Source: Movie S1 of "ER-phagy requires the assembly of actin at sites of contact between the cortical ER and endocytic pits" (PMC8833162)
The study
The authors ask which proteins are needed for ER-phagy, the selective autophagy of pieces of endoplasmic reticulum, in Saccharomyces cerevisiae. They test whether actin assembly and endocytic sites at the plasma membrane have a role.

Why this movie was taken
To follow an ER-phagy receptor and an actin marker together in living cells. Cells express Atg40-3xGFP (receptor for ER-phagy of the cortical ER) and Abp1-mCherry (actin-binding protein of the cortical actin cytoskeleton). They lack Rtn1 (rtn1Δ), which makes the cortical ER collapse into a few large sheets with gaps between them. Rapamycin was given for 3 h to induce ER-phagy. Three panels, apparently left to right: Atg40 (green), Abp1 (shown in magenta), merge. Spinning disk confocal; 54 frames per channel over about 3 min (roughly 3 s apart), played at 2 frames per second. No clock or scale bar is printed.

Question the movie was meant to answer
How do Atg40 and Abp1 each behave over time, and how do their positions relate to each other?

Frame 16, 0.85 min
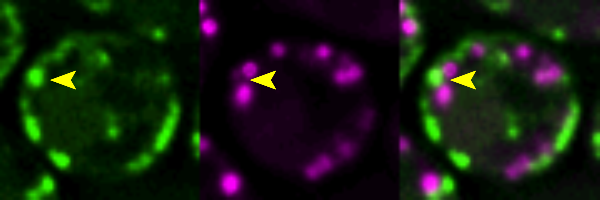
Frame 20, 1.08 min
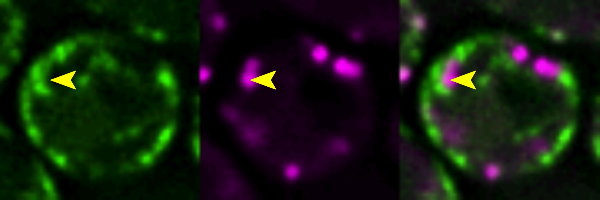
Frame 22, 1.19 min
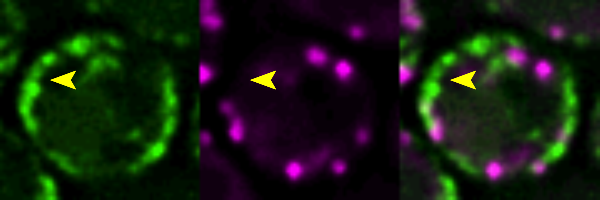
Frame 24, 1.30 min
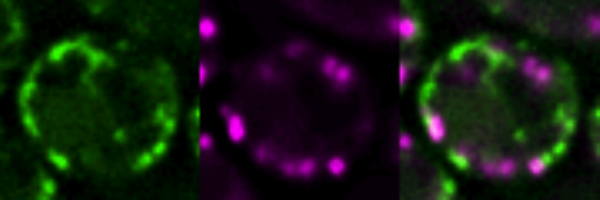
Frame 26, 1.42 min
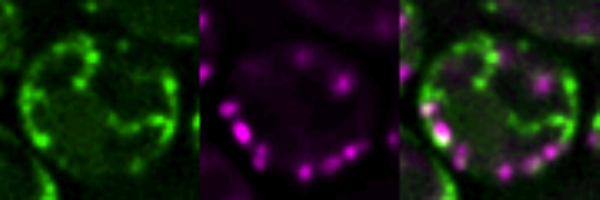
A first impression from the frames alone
Atg40 condenses or projects inward in the space between two neighbouring actin patches. Seen: at 0.85 min a round Atg40 focus sits beside two Abp1 patches. At 1.02 min an Atg40 prong points inward between two patches. At 1.53-1.58 min a thick Atg40 prong lies between a weaker and a large patch. At 1.92 min a large round Atg40 focus lies between two patches. The notes describe each case separately, not as a shared geometry. Inference: two actin networks growing side by side could exclude ER from their own areas and squeeze it into the strip between them, making a focus or prong without any direct pull or ER-actin tether. That would reconcile local ER-actin exclusion with apparent colocalisation at low resolution. Patches are crowded, so chance is a serious alternative.

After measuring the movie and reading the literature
Receptor between two actin patches: no general pattern
In about three brief episodes in one yeast cell, a spot or inward spike of an ER-phagy receptor does sit between two actin patches, but across the rest of that cell's movie this arrangement is no commoner than chance.

The tests that would settle the cause, a general ER marker and actin inhibitors, cannot be run on these files. The tests of the geometry that could be run came out against a general pattern.

Atg40 marks cortical ER destined for ER-phagy; Abp1 marks actin patches at endocytic sites. The first reader saw Atg40 spots and inward prongs between neighbouring patches and proposed that two growing actin networks squeeze ER into the strip between them.

The pictures are right. At 0.85, 1.02, 1.53-1.58 and 1.92 min an Atg40 peak lies between two Abp1 patches on the upper-left cortex. Counted by place and time, this is about three episodes in one cell. Frames 28-29 are the best. The first two cases sit beside an arrow drawn on the movie.

As a rule it is absent. With each position scaled to its own average, 180 pair midpoints differed from their outer sides by -0.019, against -0.001±0.031 for time-shifted data. Of 149 strong rim foci 23% lay between patches, against 22% by chance; of 92 inner prongs 22%, against 24%. Among bright pairs, the ten cited pair-frames score 0.99 inside the rim and the 51 others -0.025. Spiked-in prongs at half of those 51 were plain and at a quarter borderline; the rim version of this held-out test is weak.

Some measurements speak for the first reader. The cited cluster beats time-shifted clusters in the inner band and, without arrow frames, still gives 0.55 against -0.01±0.23 from seven pair-frames. Very bright pairs together reach p=0.02-0.05 inside the rim, carried by the same window. But that window also holds opposite pairs at frames 25-26. A rare local event remains possible.

The proposed cause lacks its premise at this resolution: Atg40 is not measurably depleted where Abp1 is. Movie S2, with static Scs2, shows no midpoint excess in 154 pairs. It is a different protein, so it is not a true repeat.

The source paper reports brief Abp1 overlap with Atg40 and Atg40 at sheet edges, but not this geometry in the passages and Fig. 6 that I opened. Earlier work shows endocytosis starting off the ER, and Atg40 puncta forming with autophagosomes. My inference is that crowded patches and fast-changing Atg40 produced these views by chance.

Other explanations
1. Squeezing between actin networks as a general rule (about 4%). For: how f19, f28-29 and f35 look. Against: null midpoints. Its premise, local exclusion, is not detected: lag-0 Atg40-Abp1 correlation -0.010 on the rim, +0.055 and +0.094 deeper, all within about 1.3 null sd; Atg40 at bright patches 0.97-1.02 of its mean. Exclusion below the resolution is untested.
2. Rare squeezing, only at some sites (about 8%). For: checks. Against: none in 51 held-out bright pairs, though less than about a quarter would be missed.
3. ER tubules or sheet edges reaching inward without actin: part of the chance explanation, since inner Atg40 signal also occurs around 250-270° and prongs occur beside one patch or none at null rates.
4. Pull by an ER-endocytic tether (about 5%). Against: no Atg40 enrichment at patches; the paper saw no stable association. Not tested by perturbation here.
5. Optics or drawing (about 8%). The arrow contributed: the inner score of the cited window falls from 0.99 to 0.55 without arrow frames (n falls from 10 to 7). Abp1 peaks 2-13 px inside Atg40 in 7 of 8 sectors, opposite in one (the 270° sector, where Atg40 peaks deep), more at left and top than right and bottom; it occurs on opposite sides, so it is not only a channel shift, but part of it may be. Lags of -3 to +3 frames show no relation.

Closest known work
Nearest: PMC8833162 (passages and Fig. 6 opened): same movie, reports overlap at sheet edges and an inward-delivery model; differs in having no between-patches geometry.
PMC3322162 (opened, passages): 93±10% of Ede1 endocytic sites lie off cortical ER (144 cells), and endocytic events are randomly placed within ER-free membrane. Same: ER and endocytic sites are complementary. Differs: ER positions endocytosis, not actin shaping ER; no Atg40.
PMC7335187 (opened, passages): Atg40 forms puncta with Atg1/Atg8 when autophagosomes form, an alternative origin for foci; no actin pairs in the passages read.
Reference 35 of the source (Encinar del Dedo) was searched for and not found; known only through the source paper.
Left as new: only an unproven description of about three episodes.

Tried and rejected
Pair distances 8-15° to 32-60° (the widest gave rim 0.071, null 0.009±0.058, p=0.20). Thresholds 45-140 and three radial bands: weak inner excess for bright pairs, 0.115 against -0.048±0.073, followed up and absent in held-out pairs. Arrow frames dropped. Poor first rim fit replaced; the first arrow mask was too broad. No repeated frames; green saturation at most 0.44% in sampled frames.

